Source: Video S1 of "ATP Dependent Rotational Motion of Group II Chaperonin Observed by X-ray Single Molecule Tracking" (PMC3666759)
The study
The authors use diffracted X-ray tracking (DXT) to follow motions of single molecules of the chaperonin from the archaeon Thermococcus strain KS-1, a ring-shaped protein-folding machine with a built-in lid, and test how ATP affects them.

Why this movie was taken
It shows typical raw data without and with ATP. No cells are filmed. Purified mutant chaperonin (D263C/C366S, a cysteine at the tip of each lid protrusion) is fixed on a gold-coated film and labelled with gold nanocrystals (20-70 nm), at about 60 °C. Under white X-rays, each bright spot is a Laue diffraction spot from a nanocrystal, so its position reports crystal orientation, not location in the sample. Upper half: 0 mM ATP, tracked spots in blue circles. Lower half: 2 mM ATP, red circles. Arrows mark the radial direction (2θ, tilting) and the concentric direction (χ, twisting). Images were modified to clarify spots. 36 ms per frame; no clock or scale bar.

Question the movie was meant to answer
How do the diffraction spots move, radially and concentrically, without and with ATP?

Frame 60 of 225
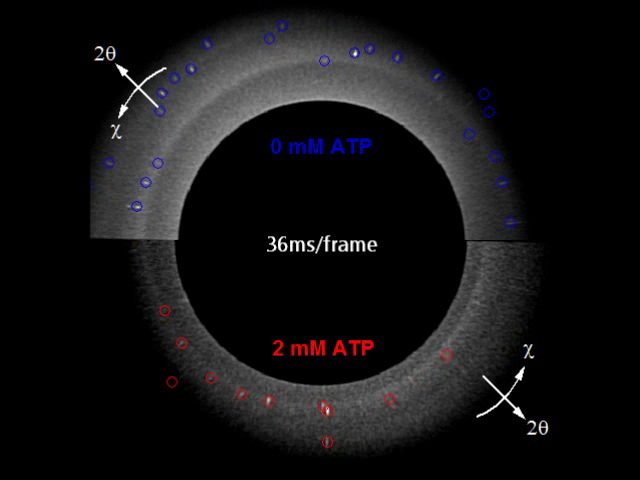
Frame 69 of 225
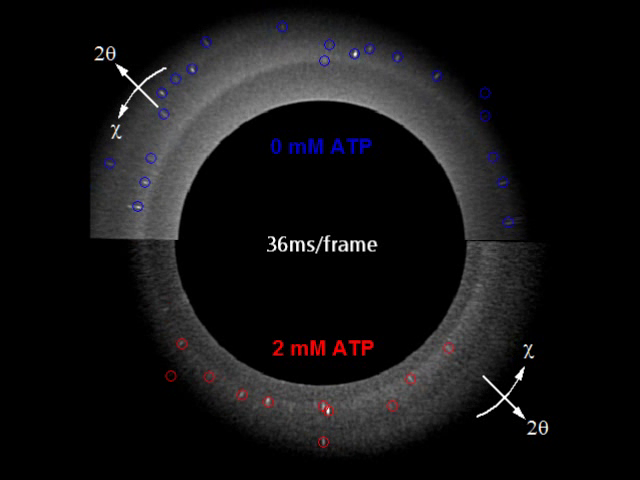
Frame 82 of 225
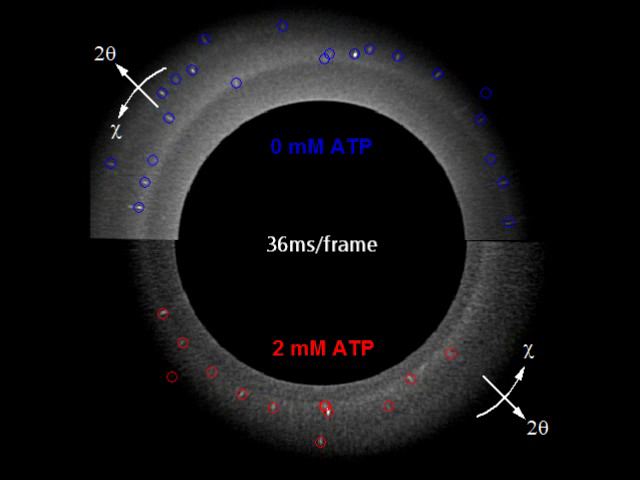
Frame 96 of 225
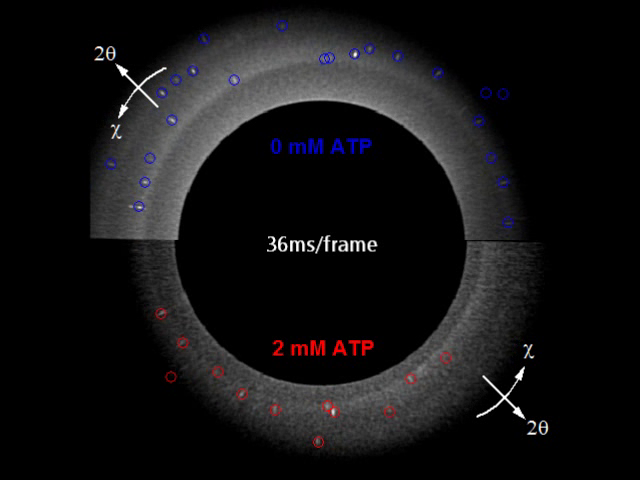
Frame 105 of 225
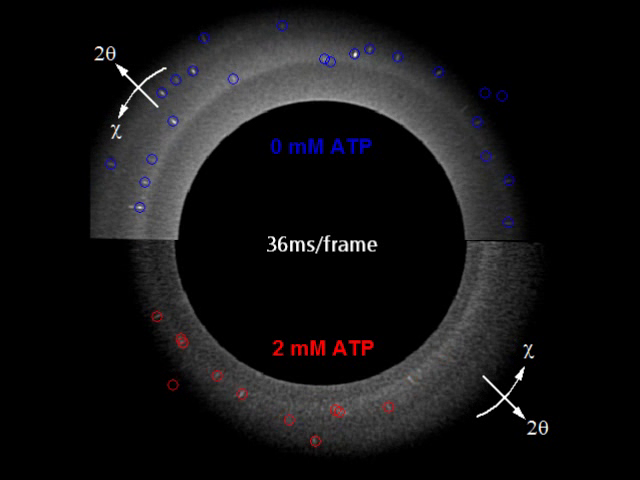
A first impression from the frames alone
The mid-movie reversal looks like a reversible visit to a second orientation about 7° away. Seen: the spot stays near one χ position at about frames 58-89, turns along the arrow, stays near a second position roughly 7° away at about 109-134, then returns by 145-153 to almost the χ it left, at nearly constant 2θ. The second dwell is about six exposures, near 0.2 s. The notes treated this as reversal followed by renewed turning; a return to the same angle suggests two preferred orientations. Inference: the ring or lid may have two torsional states, or the tether two resting positions. 0.2 s is short compared with the seconds-long closing twist reported for this chaperonin, so a full lid cycle is unlikely. Angles are read from circle positions on contact sheets.

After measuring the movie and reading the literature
Several neighbours share the bright spot's swing
In one recording with ATP, the brightest crystal spot twists about 6-7 degrees and comes back, but four of the six other moving spots visible during the outward swing twist with it while stuck crystals stay still, so this is not good evidence for one protein flipping between two positions.

What could not be tested comes first. There is one movie, one swing, and almost no twisting without ATP, so cause and generality are open.

Each spot reports a gold crystal's orientation; travel round the ring means twisting. I collapsed 225 frames to 50 real exposures and measured the bright spot in each.

The swing exists. The spot slows near 2.5°, moves to 8-9.5°, stays six exposures (0.22 s), and comes back through 2.2°. The mean levels differ by 6.1°, the peak excursion is 7.3°, so the first reader's size and frames were good.

The return is weaker than it looked. The spot passes its old angle in about one exposure and carries on to -8°, as any path that turns back and keeps going must. Its radius is about 3 pixels larger on return, against a fixed-spot scatter of 0.4. On the first descent it crossed the second angle without stopping.

Neighbours weaken the single-protein reading further. From exposure 17 to 24, four of six other moving spots twist the same way by 3-12°, one is flat and one goes the other way; three of three fixed tracks do not move. On the return, two of three tracked spots follow; the two closest neighbours can no longer be followed. Against the mean of the others the bright spot's steps correlate at 0.74, or 0.61 without the two closest, above every time-shifted control. Spot by spot, 11 of 11 are positive but only five pass alone. Outside the swing the correlation is still 0.54. Later, seven of seven moving tracks drift the same way.

Seen: partial synchrony in this recording. Inferred: a shared influence such as linked or loosened material, flow or beam effects. It is not rigid: separations change, and common rotation removes only 40% of twisting power. AFM of the components shows mostly separate particles, which gives a patch no support. Chance among smoothly wandering, author-chosen tracks remains the main rival. Synchronised ATP cycles are unlikely with ATP constantly present and slow turnover.

The paper pools trajectories or plots paths without time or clipped near their start. The nearest study says spots move in different directions and treats them independently. Beam-driven and medium-driven rotation are known; I found no report of spots twisting together.

The deciding test is cross-spot correlation over the raw recordings with ATP, without ATP, and without protein.

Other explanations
1. Two torsional states of one ring or tether, independent of neighbours: about 7%. For: two slow stretches. Against: concurrent neighbours, no pause on the third pass, different radius on return. 73.6% of phase-randomised surrogates of B also show two plateaus more than 4° apart (a weak test, they share B's spectrum).

2. Independent persistent turning of several crystals, matching by chance: about 15%. For: smooth steps (lag-1 autocorrelation 0.59), authors' choice of tracks, few spots, 6 of 11 single tests fail. Against: pooled correlations beat all 48 shifts of B with A and C excluded; A-B-C joint phase-randomised 0 of 5000.

3. A, B and C are reflections of one rigid nanocrystal: about 5%. Against: separations change by 12-13°. A flexible cluster belongs to the best explanation.

4. ATP-driven twisting synchronised among chaperonins: about 5%. Against: no trigger, ATP always present, wild-type turnover about 8 ATP per minute. Not directly tested.

5. Tracking artefact or swap where B and C touch: about 3%. Against: separate spots A, 9 and 11 swing too; circle and centroid of B agree within 0.5° except one exposure (1.5°).

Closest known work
Nearest: PMC4165275 (opened, passages), DXT on acetylcholine receptors. Same method; says spots mostly come from different nanocrystals, move in different directions at different speeds and are analysed independently. Differs: no cross-spot correlation in the passages read. What is left as new is the measured partial synchrony between spots in one chaperonin recording.

PMC3666759 (source, opened in full): same movie, pooled twisting, no dwell or cross-spot test.
PMC3136518 (opened, passages): same chaperonin, about 35° helical-protrusion rotation after ATP release; a larger step, not 6-7° visits.
PMC5929357 (opened, passages): X-ray heating and radiation pressure rotate particles; cites earlier gold-nanocrystal work. A possible driver, not a shared swing.
PMC5665898 (opened, passages): gold crystals moved by lysozyme networks; no neighbour synchrony in the passages read.
PMC10573657 (opened, passages), PMC5979372 and PMC10573753 (no keyword match): nothing comparable found. Seven searches, titles and abstracts of open papers only.

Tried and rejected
- A first circle finder was swamped by text and fixed features; replaced by seeded fits and a stricter detector with linking.
- The linker joined C onto B's path where they touch, so B, A and C use seeded tracks.
- C after its circle disappears (exposures 27-35): only a faint companion, peak ratio about 1-5; no claim that C returned.
- 2θ synchrony among moving spots: not clear.
- Rigid three-axis rotation: no gain over a common twist.
- Single-spot time-shift tests: 6 of 11 fail; four further tracks (10, 20, 22, 23) were too short.
- No hidden Markov fit: one track with one visit per level cannot separate two states from smooth wandering.
- No absolute 2θ calibration; tracks were chosen by the authors.

